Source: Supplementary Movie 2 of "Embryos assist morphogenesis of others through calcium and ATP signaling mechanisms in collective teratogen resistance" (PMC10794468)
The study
The authors raise Xenopus laevis embryos in groups of different sizes, expose them to agents that disturb development, and test whether and how embryos influence one another. In a separate assay they wound one embryo mechanically and image calcium in it and in an untouched embryo sharing the same medium.

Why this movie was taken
It is part of the mechanical injury assay. Two embryos (stage 10-12) sit apart in one channel of an acrylic holder in 0.1x MMR medium; no drug is mentioned for this movie. mRNA for the calcium sensor GCaMP6s was injected into all four cells at the 4-cell stage (greyscale, brighter when calcium rises). The left embryo was wounded with a pulled glass needle; the right one was not. In a companion movie the bright spot on the injured embryo is described as the injury site. Single panel, Axio Zoom microscope, acquired at one image every 2 s. The printed clock, read as min:s after injury, runs from 00:00 to 19:22. Scale bar 500 µm.

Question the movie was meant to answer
What does the calcium signal do, where and when, in each of the two embryos after one is wounded?

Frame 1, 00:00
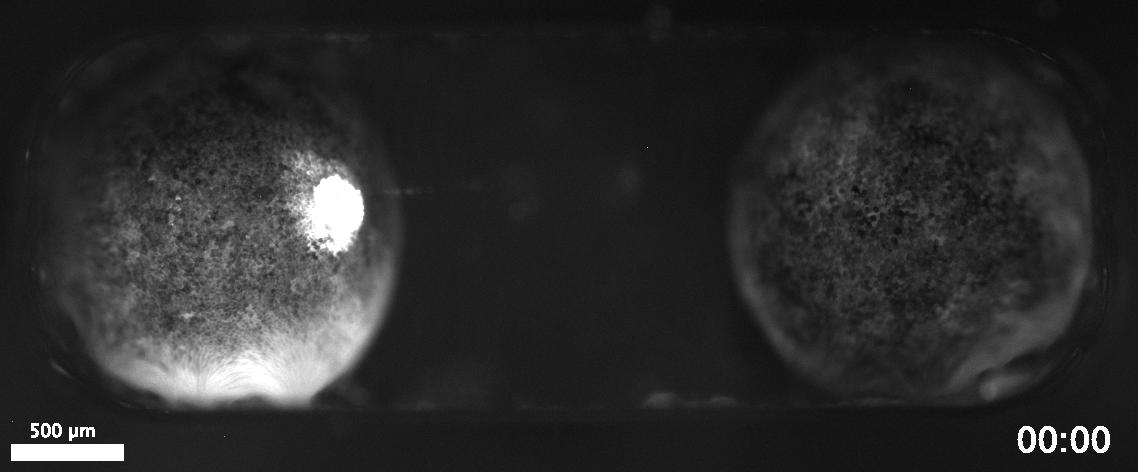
Two Xenopus gastrulae share one channel of dilute saline, so anything linking them must cross the medium between them. Each is covered by a tight ectodermal epithelium, here a mosaic of small cells whose pigment probably screens some of the GCaMP6s light. Resting cells pump cytosolic calcium down to roughly 100 nM, far below the level in the medium. From other work, tearing the membrane lets calcium flood in, and neighbours can join through store release, gap junctions or extracellular ATP. The rise helps drive membrane resealing and actomyosin contraction that closes the wound. The experiment asks how far this response travels within the wounded embryo, and whether the intact one responds too.

At the start of the clock, the wounded embryo already has a strong local calcium response: GCaMP6s saturates over a patch about 250 by 350 µm, many cells wide, with a weaker, ragged fringe extending into adjacent ectoderm. Its margin is also bright where streaked, apparently elongated cells converge, possibly near the blastopore; one frame cannot separate raised calcium there from paler, less pigmented tissue or tissue tension around a second disturbance. The untouched embryo is dim, with no comparable hot spot, and supplies the baseline for judging any later response.

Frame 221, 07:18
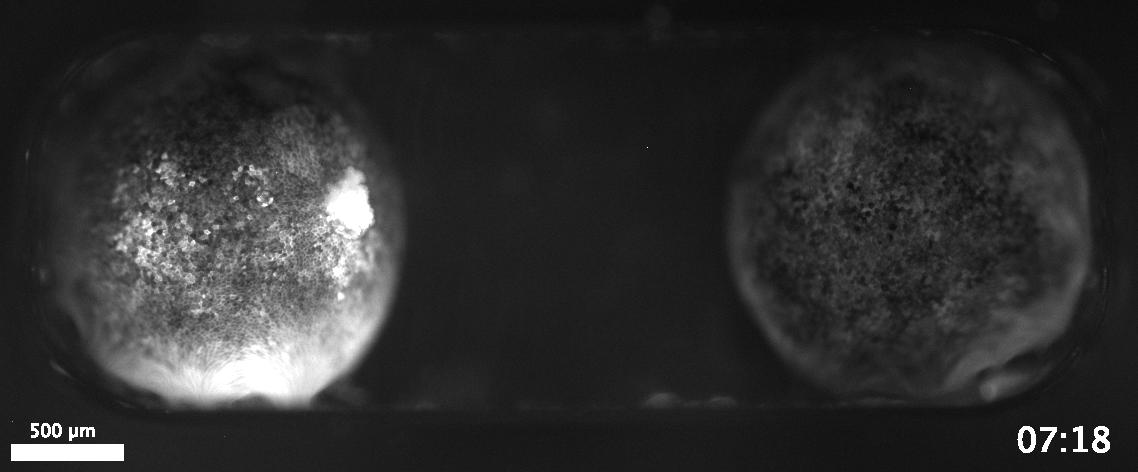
The wounded ectoderm sends out a calcium wave, and then further, smaller ones, while the wound itself stays high. The first front passes about 330 µm from the wound centre at 10 s, 600 µm at 01:12, 750 µm at 02:24 and 780-800 µm by 03:38. Its advance beyond the wound patch grows roughly with the square root of time, as expected of a signal that spreads by diffusion and dilutes, perhaps ATP acting through store release; gap-junction relay remains possible. Cells near the wound dim again while the front is still moving, so a bright, patchy arc forms. A second sector runs toward the margin, peaks near 02:00 and fades by about 05:00.

The wound cells then excite their surroundings again. From about 03:24 GCaMP6s rises beside the wound and the activity spreads to roughly 400 µm by 04:45; a smaller burst on the flank follows near 05:30, and a stronger one starts near 06:40. Meanwhile distant cells stay active and the outer limit creeps toward 0.9-1 mm.

The saturated patch loses about 40% of its area and becomes lumpy, probably from contraction and rounded, damaged cells. The streaked margin stays bright throughout, favouring a high baseline there. The untouched embryo shows only isolated cell pulses, about one a minute.

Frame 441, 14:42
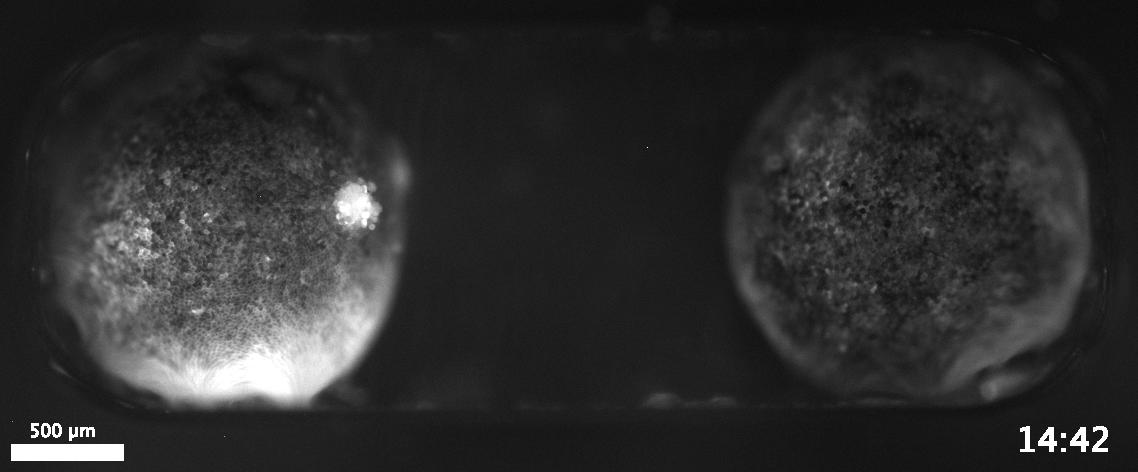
The untouched embryo now shows a weak, delayed calcium rise that starts at its facing edge and works inward. GCaMP6s begins to climb in the quarter-millimetre nearest the wounded embryo at about 07:45, with single bright cells there by 08:40. The rise reaches 0.2-0.3 mm from that edge near 09:40, 0.4 mm near 12:30 and about 0.6 mm near 14:15, cell by cell rather than as a sharp front, at roughly 80 µm per minute. Pulses were rare before 07:18 and now become frequent, but mostly on the facing side. The embryos are about 1.4 mm apart and not touching, so a signal released by the wound would have to travel through the medium. Side, delay and slow inward recruitment fit a diluting signal, probably helped by slight flow. ATP is a candidate, but this movie does not identify it, and spontaneous activity cannot be fully excluded.

Meanwhile the wounded ectoderm fires in bursts that weaken. The one begun near 06:40 travels to roughly 550-600 µm by about 08:30; others near 09:30 and 11:20 fade within about 350 µm. A distant group nearly 1 mm away stays active but thins. The wound compacts to roughly 200 µm and resolves into rounded, still-bright cells. A rounded body detaches from it by about 09:20 and moves outward, with a smaller one by 11:00, probably shed cells that could also release signals.

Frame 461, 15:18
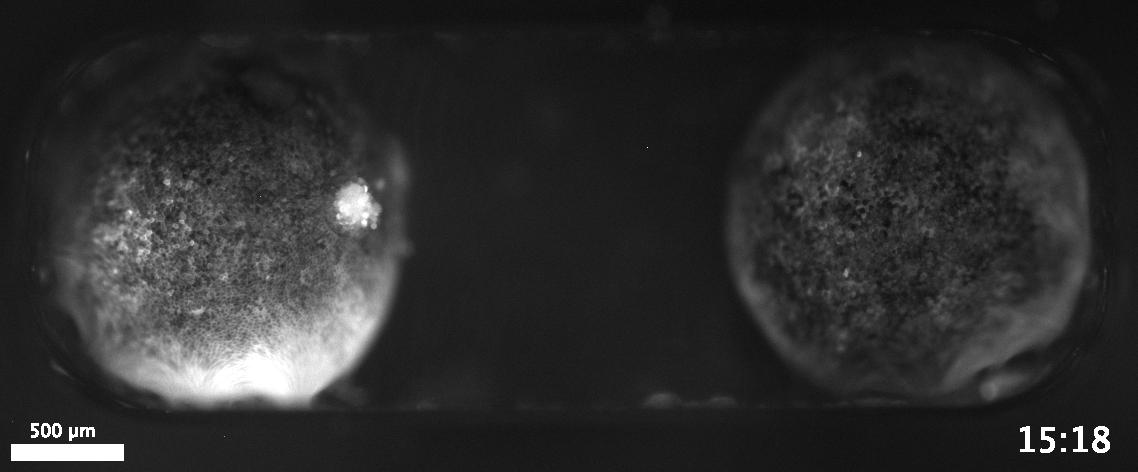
Both embryos now show asynchronous calcium activity in single cells rather than a travelling front. In the wounded embryo, a few isolated ectodermal cells that were bright at 14:42 dim within about 12 s, while another lights up by about 15:06 and is still bright at 15:18. Their immediate neighbours do not follow, so no new front forms. Brief store release followed by pumping would fit, with too little signal passed on to recruit adjacent cells. The group nearly 1 mm from the wound stays active, though its brightest members change. The wound cluster stays compact and bright, suggesting its rounded cells are not clearing much calcium, and one small rounded cell or fragment begins to separate from its outer side.

The untouched embryo's facing side remains active and is slightly dimmer, with isolated bright cells, one near its centre. Such flickering resembles spontaneous transients known from other work: in later Xenopus skin, inserting cells show asynchronous, cell-autonomous pulses of about 20 s [PMC12274442]. Individual flashes therefore cannot be attributed to the wound; the delayed onset at the facing side remains the stronger evidence.

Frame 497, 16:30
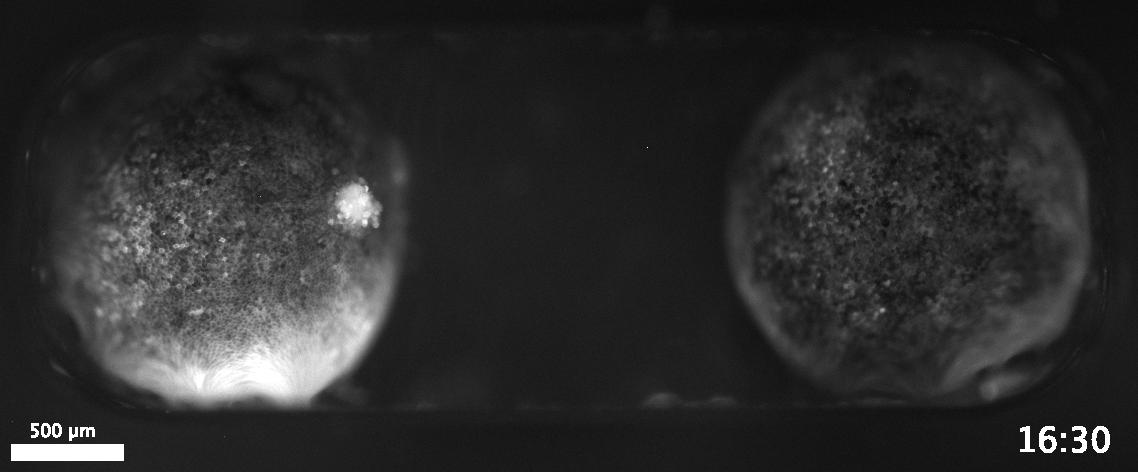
The distant active ectoderm of the wounded embryo is quieting cell by cell rather than sending out another wave. GCaMP6s falls in many of the brightest cells far from the wound, leaving a looser scatter that reaches toward the embryo's centre. One cell brightens by about 15:42 and has dimmed by 16:18; an adjacent pair, roughly 0.6 mm from the wound, appears by 15:54 and remains lit at 16:30. Their different timing and duration suggest local store release and clearance; the pair may share calcium or a messenger through junctions, or be recently divided sisters. The wound cluster stays bright and compact, so its cells still have not recovered.

At the bright margin, streaks sharpen around a second focus from about 16:18. Local contraction or folding of the tissue is probable, and focusing cells together could itself raise the signal there.

The untouched embryo keeps a weak scatter of active cells, now including some nearer its centre and lower flank, but no coherent front.

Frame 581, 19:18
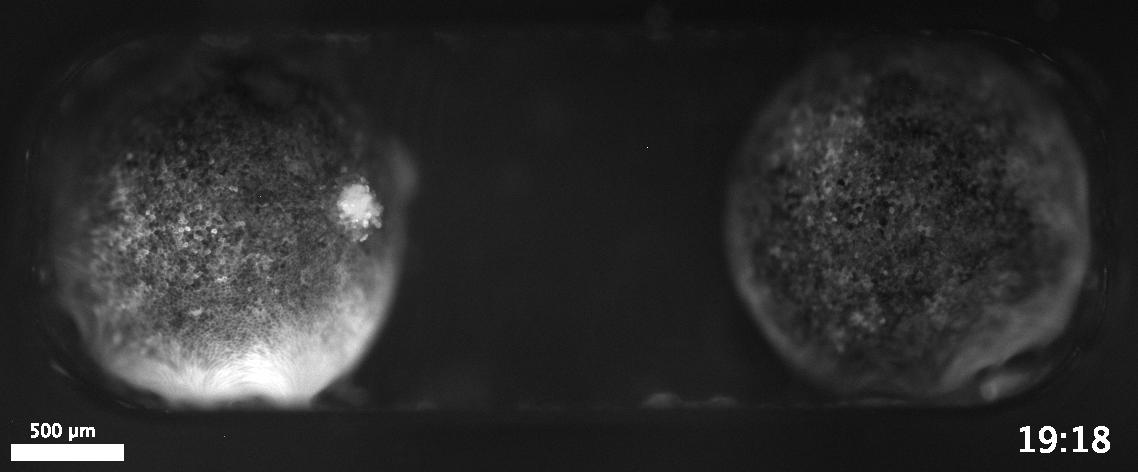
The wounded embryo's ectoderm is still firing in short local bursts, so the quieting noted at 16:30 was only partial. The outermost group keeps losing signal, while fresh cells light up closer to the embryo's centre, building by 18:24-18:54 into a loose group about 0.75 mm from the wound. A compact cluster of a few cells, roughly 0.5 mm from the wound, is bright at 18:54 and mostly dim 24 s later. Such grouping suggests neighbours sharing a signal through junctions or local ATP, but relay fails after a few cells and no front forms.

The wound stays compact and much brighter than its surroundings but is slowly dimming, through partial calcium clearance or loss of sensor. A blurred rounded body at the embryo's edge bulges further outward, consistent with continuing extrusion. The second focus at the margin has lost its extra brightness by 17:02, so it was a transient contraction or a local calcium rise.

The untouched embryo's facing side dims to about half of its gain by 17:30, then recovers to its highest level near 19:00, so the response fluctuates but has not run down. One cell lights near 17:44, peaks near 18:00 and is back to baseline by 18:44 without recruiting neighbours.

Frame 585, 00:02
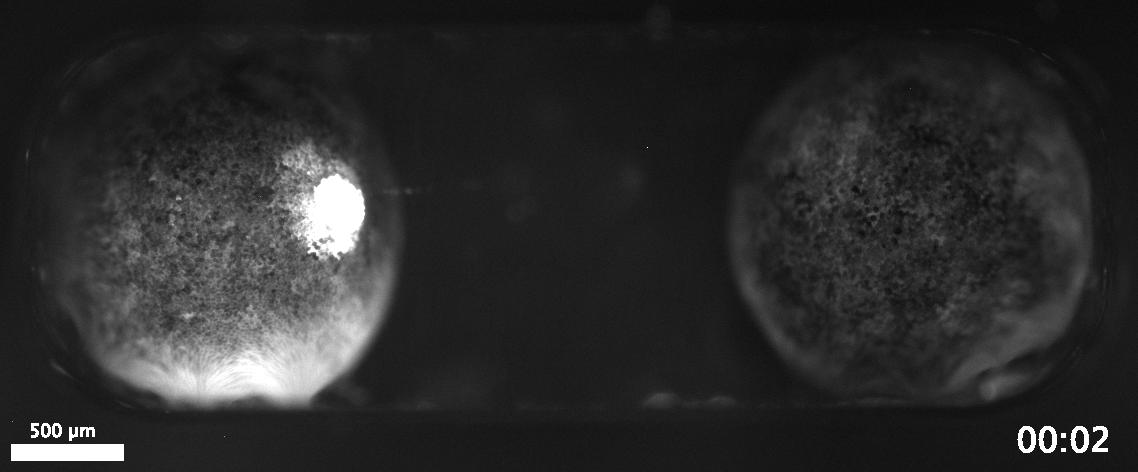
The recording has restarted: the clock runs on to 19:24 and then returns to 00:02, so this is the first injury response replayed, not a second wound. In the last seconds before the restart, the wounded embryo's distant ectoderm is still active in scattered cells, and the wound is unchanged.

Set side by side, the two states show the net change. At 2 s, calcium entry saturates GCaMP6s over a patch of about 250 by 350 µm, while far ectoderm is evenly dim. After 19 minutes the wound is a compact cluster of about 200 µm, and the far cells are brighter. The untouched embryo's facing side is likewise dimmer at 2 s, supporting the delayed rise, though its upper part was already slightly paler.

The margin's second focus is present at 2 s, so my suggestion of a late contraction at 16:30 is weakened. A faint thread leads from the wound into the medium, possibly leaked material or needle debris.

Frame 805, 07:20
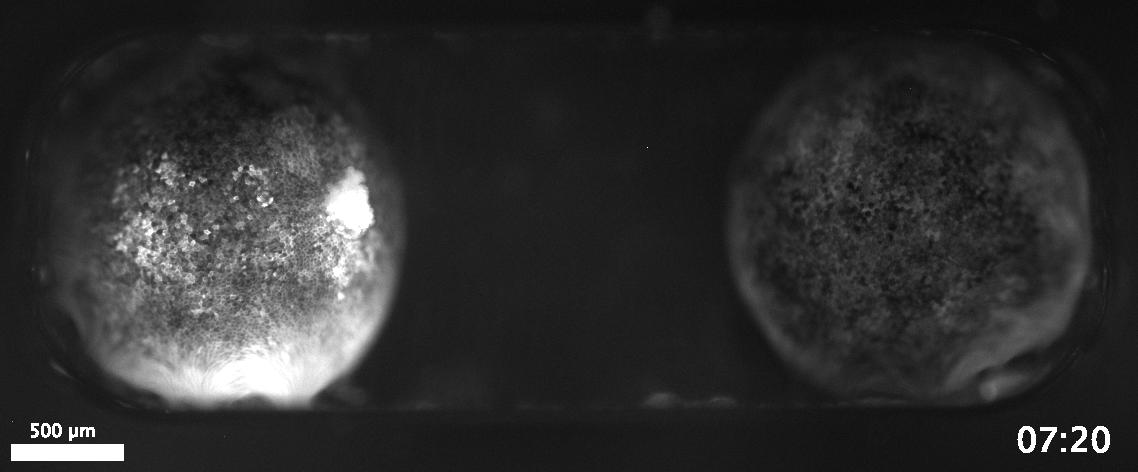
This replayed injury response is the same event, so it adds detail but no independent confirmation. It shows that cells behind the wave had fired and recovered: inner-edge cells of the arc and flank cells beside the wound are bright at 01:14 but dim by 02:26, while GCaMP6s rises farther out. Calcium therefore peaks and clears within about a minute or two there, probably by pumping into stores and out of the cell. From other work, wounded Xenopus gastrulae send such calcium waves through the epithelium, closely followed by apical F-actin assembly [PMC10918254]; actin is not labelled here.

The main front reaches roughly 600, 750 and 790 µm from the wound at 01:14, 02:26 and 03:38. This slowing fits a released signal diluting below threshold, or a relay losing strength. Some cells stay dark among bright neighbours, so responsiveness, sensor level or pigment differs cell by cell.

Two further waves leave the wound before 07:20. The first peaks about 190 µm away near 04:06 and 360 µm away near 04:40; the next has begun by 06:50 and is moving outward at 07:20. Recovered cells therefore refire, suggesting renewed release from the still-overloaded wound cells. The untouched embryo shows no clear change, placing any later rise well after the main wave.

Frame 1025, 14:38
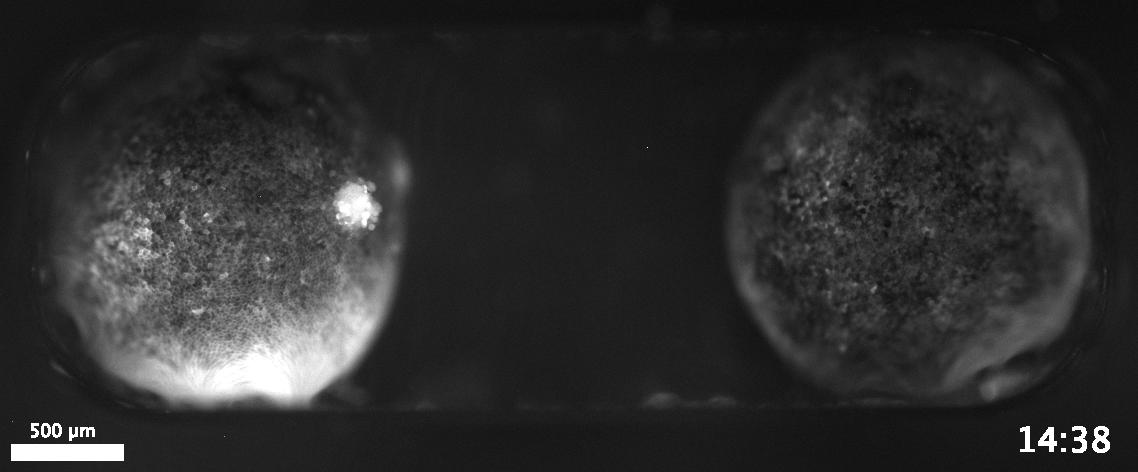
The wounded ectoderm carries a further calcium wave and then two weaker ones, so its damaged cells keep re-exciting tissue that has recovered. The wave already under way at 07:20 peaks about 360 µm from the wound then, 500 µm by 08:05 and fades near 550-600 µm by about 08:30; its flank sector runs toward the bright margin. Another near 09:30 is strongest on that flank and gets about 350 µm, and one near 11:20 stops within about 300 µm. Each reaches less far, as expected if release from the wound, perhaps of ATP, is running down; a relay between cells is also possible. The distant group outlasts these waves, with activity creeping toward 1 mm, and thins unevenly through 14:38.

The wound resolves into separate rounded cells that stay bright, consistent with lost adhesion and failed calcium clearance. Lobes already bulging at 07:20 round up into a body that separates by about 09:20, so extrusion overlaps with these bursts and could help drive them, although no burst starts visibly at the body.

The untouched embryo's facing side begins to brighten near 07:45 and the activity then spreads inward over several minutes. This onset comes only a minute after the 06:40 burst began at the wound, which seems too soon for that burst's signal to have crossed the gap, so earlier release is the more likely source.

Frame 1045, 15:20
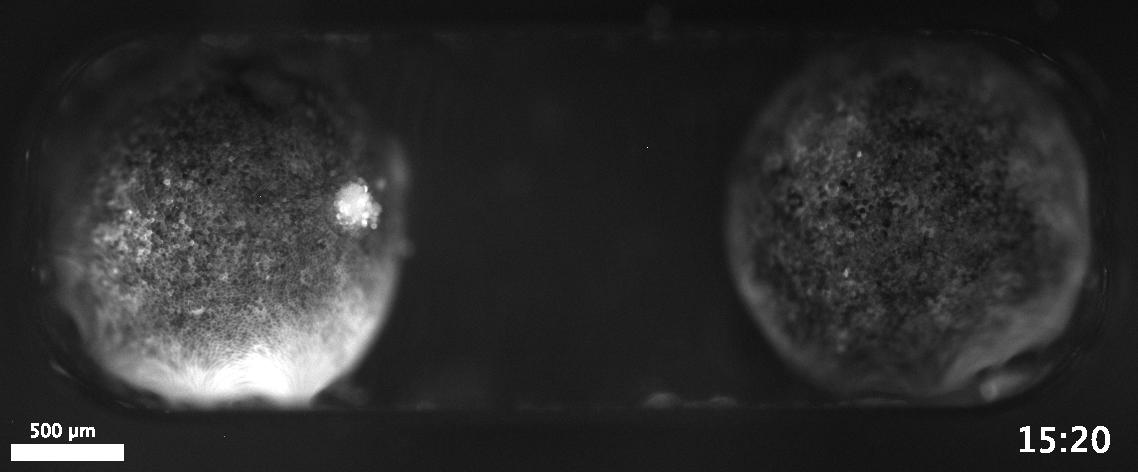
The wounded embryo's distant ectoderm is firing one cell at a time, and this replay shows that individual pulses last very different times. Two spots bright at 14:38, in the central ectoderm, have mostly dimmed by 14:56. A cell at the inner edge of the distant group peaks near 15:08 and is fading by 15:14, while another farther out lights up at about the same time and is still bright at 15:20. Neither recruits its neighbours. Brief store release with rapid clearance probably explains the short pulse, and longer release or slower pumping the other. One elongated spot stays bright throughout, so it is probably a damaged or sensor-rich cell rather than a transient. The wound cluster stays bright and compact while a small rounded piece moves away from its outer side.

The untouched embryo's facing side dims slightly as several of its brighter cells fade. Two isolated cells brighten meanwhile, one near its centre, so its response fluctuates while active cells now appear farther from the facing edge.

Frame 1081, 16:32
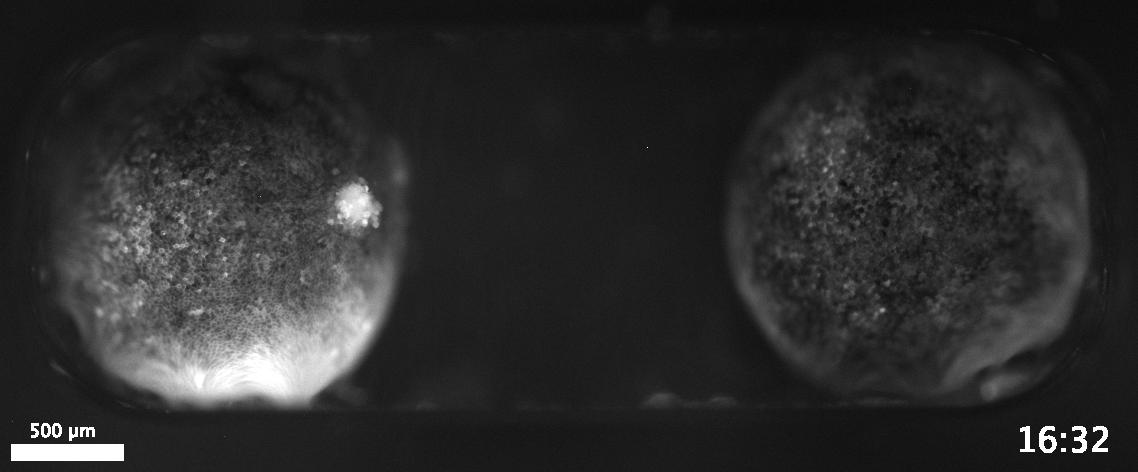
The wounded embryo's distant ectoderm is settling into scattered single-cell pulses, and this replay resolves their timing without adding independent evidence. GCaMP6s falls in the brightest far cells while pulses appear nearer the embryo's centre. A cell about 0.8 mm from the wound is bright at 15:32-15:44 and fades by 15:56; another, about 0.55 mm away, lights by 15:44 and is gone by 16:20. The adjacent pair stays lit from 15:56, weakening by 16:32. Differences in store release or pumping would explain pulses of under 30 s to over 30 s. Their order does not form a moving front.

At the margin, a wedge brightens at the second focus between 16:08 and 16:32, so a pre-existing fold or constriction probably tightened, or its cells raised calcium. Small patches also brighten on the flank below the wound.

The untouched embryo swaps active cells: some facing-side cells fade while others light centrally and lower down, again without coordinated spread.

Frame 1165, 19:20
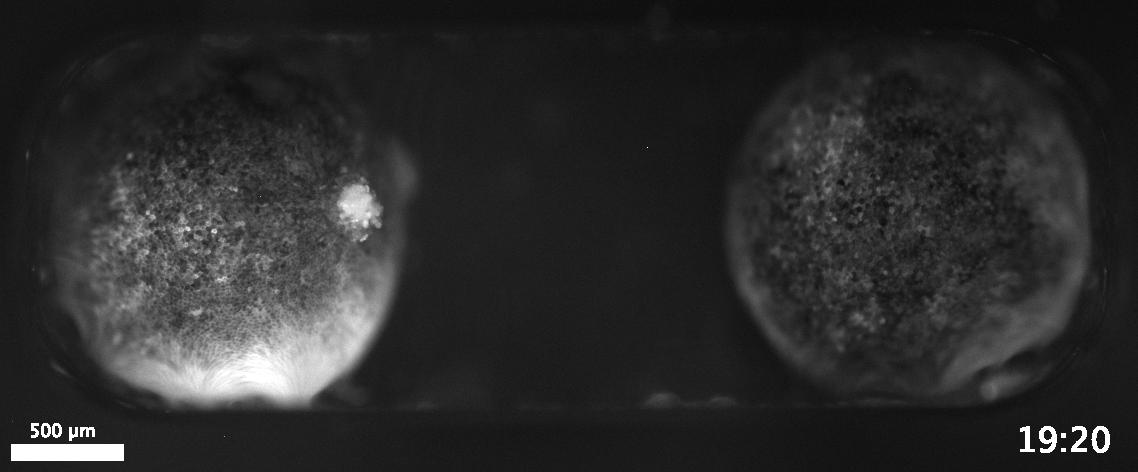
The wounded embryo's distant ectoderm ends in brief, very local calcium bursts, and this replay shows the active group being renewed by new cells. A pair about 0.6 mm from the wound and a cell about 0.75 mm away are bright at 17:26 but largely dim by 17:56. Different cells in the distant group light up by 18:26, and a few are brighter at 18:50, then fade by 19:20 as others appear. The compact cluster about 0.5 mm from the wound appears and disappears between 18:26 and 19:20. Simultaneous firing of adjacent cells fits messenger or calcium sharing through junctions, while pumping and weak regeneration probably stop its spread.

The wound cells remain much brighter than their surroundings but lose a little signal, and the rounded body bulges farther out. The margin's bright wedge has faded by 17:02, favouring a brief contraction or calcium transient over lasting folding.

In the untouched embryo the facing side dims by about 17:30 and then brightens again to its highest level near 19:00. One cell flashes alone around 17:56. A small apparent drop at 19:02 affects the whole field and is not a calcium change, so the response is continuing without a sharp wave.

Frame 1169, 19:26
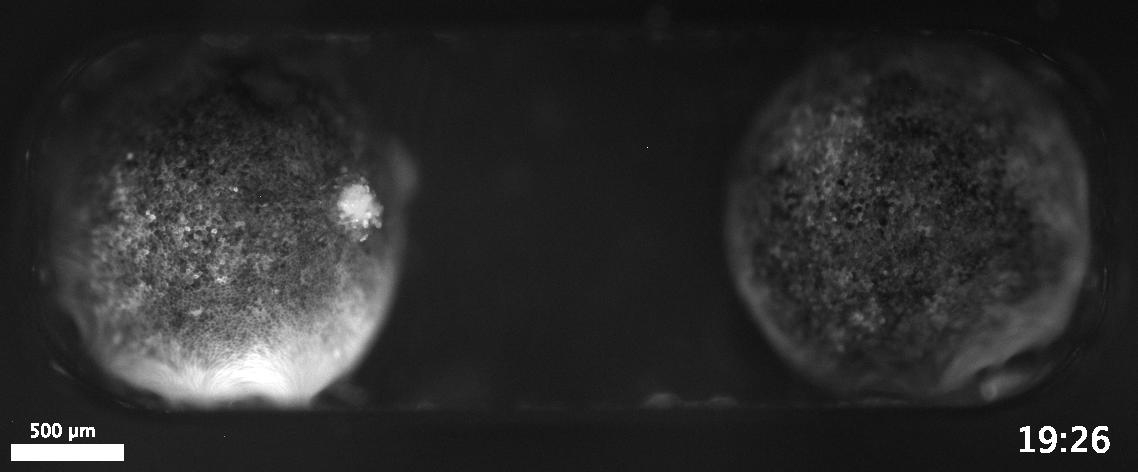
The wounded embryo's ectoderm is still making single-cell calcium pulses when the recording ends, so it has not returned to an evenly quiet state. Over these 6 s, GCaMP6s brightens in one cell about 0.55 mm from the wound and in a neighbouring pair about 0.9 mm away, while a bright cell between them dims slightly. These cells are too far apart, with unresponsive tissue between, to be one travelling front; local store release and pumping remain the likely cause. The wound cells stay bright and compact, so their raised calcium, though weaker than at first, has outlasted all of the waves.

The untouched embryo does not visibly change, keeping its weak, patchy activity, strongest on the facing side. Overall, the wounded embryo responds within seconds and spreads the signal through its ectoderm in repeated waves, whereas the intact one brightens only after nearly 8 minutes, weakly and from its facing edge inward. That order is compatible with a signal crossing the medium, and pulses were rare in the intact embryo before the rise; still, one pair without an unwounded control cannot exclude spontaneous activity.

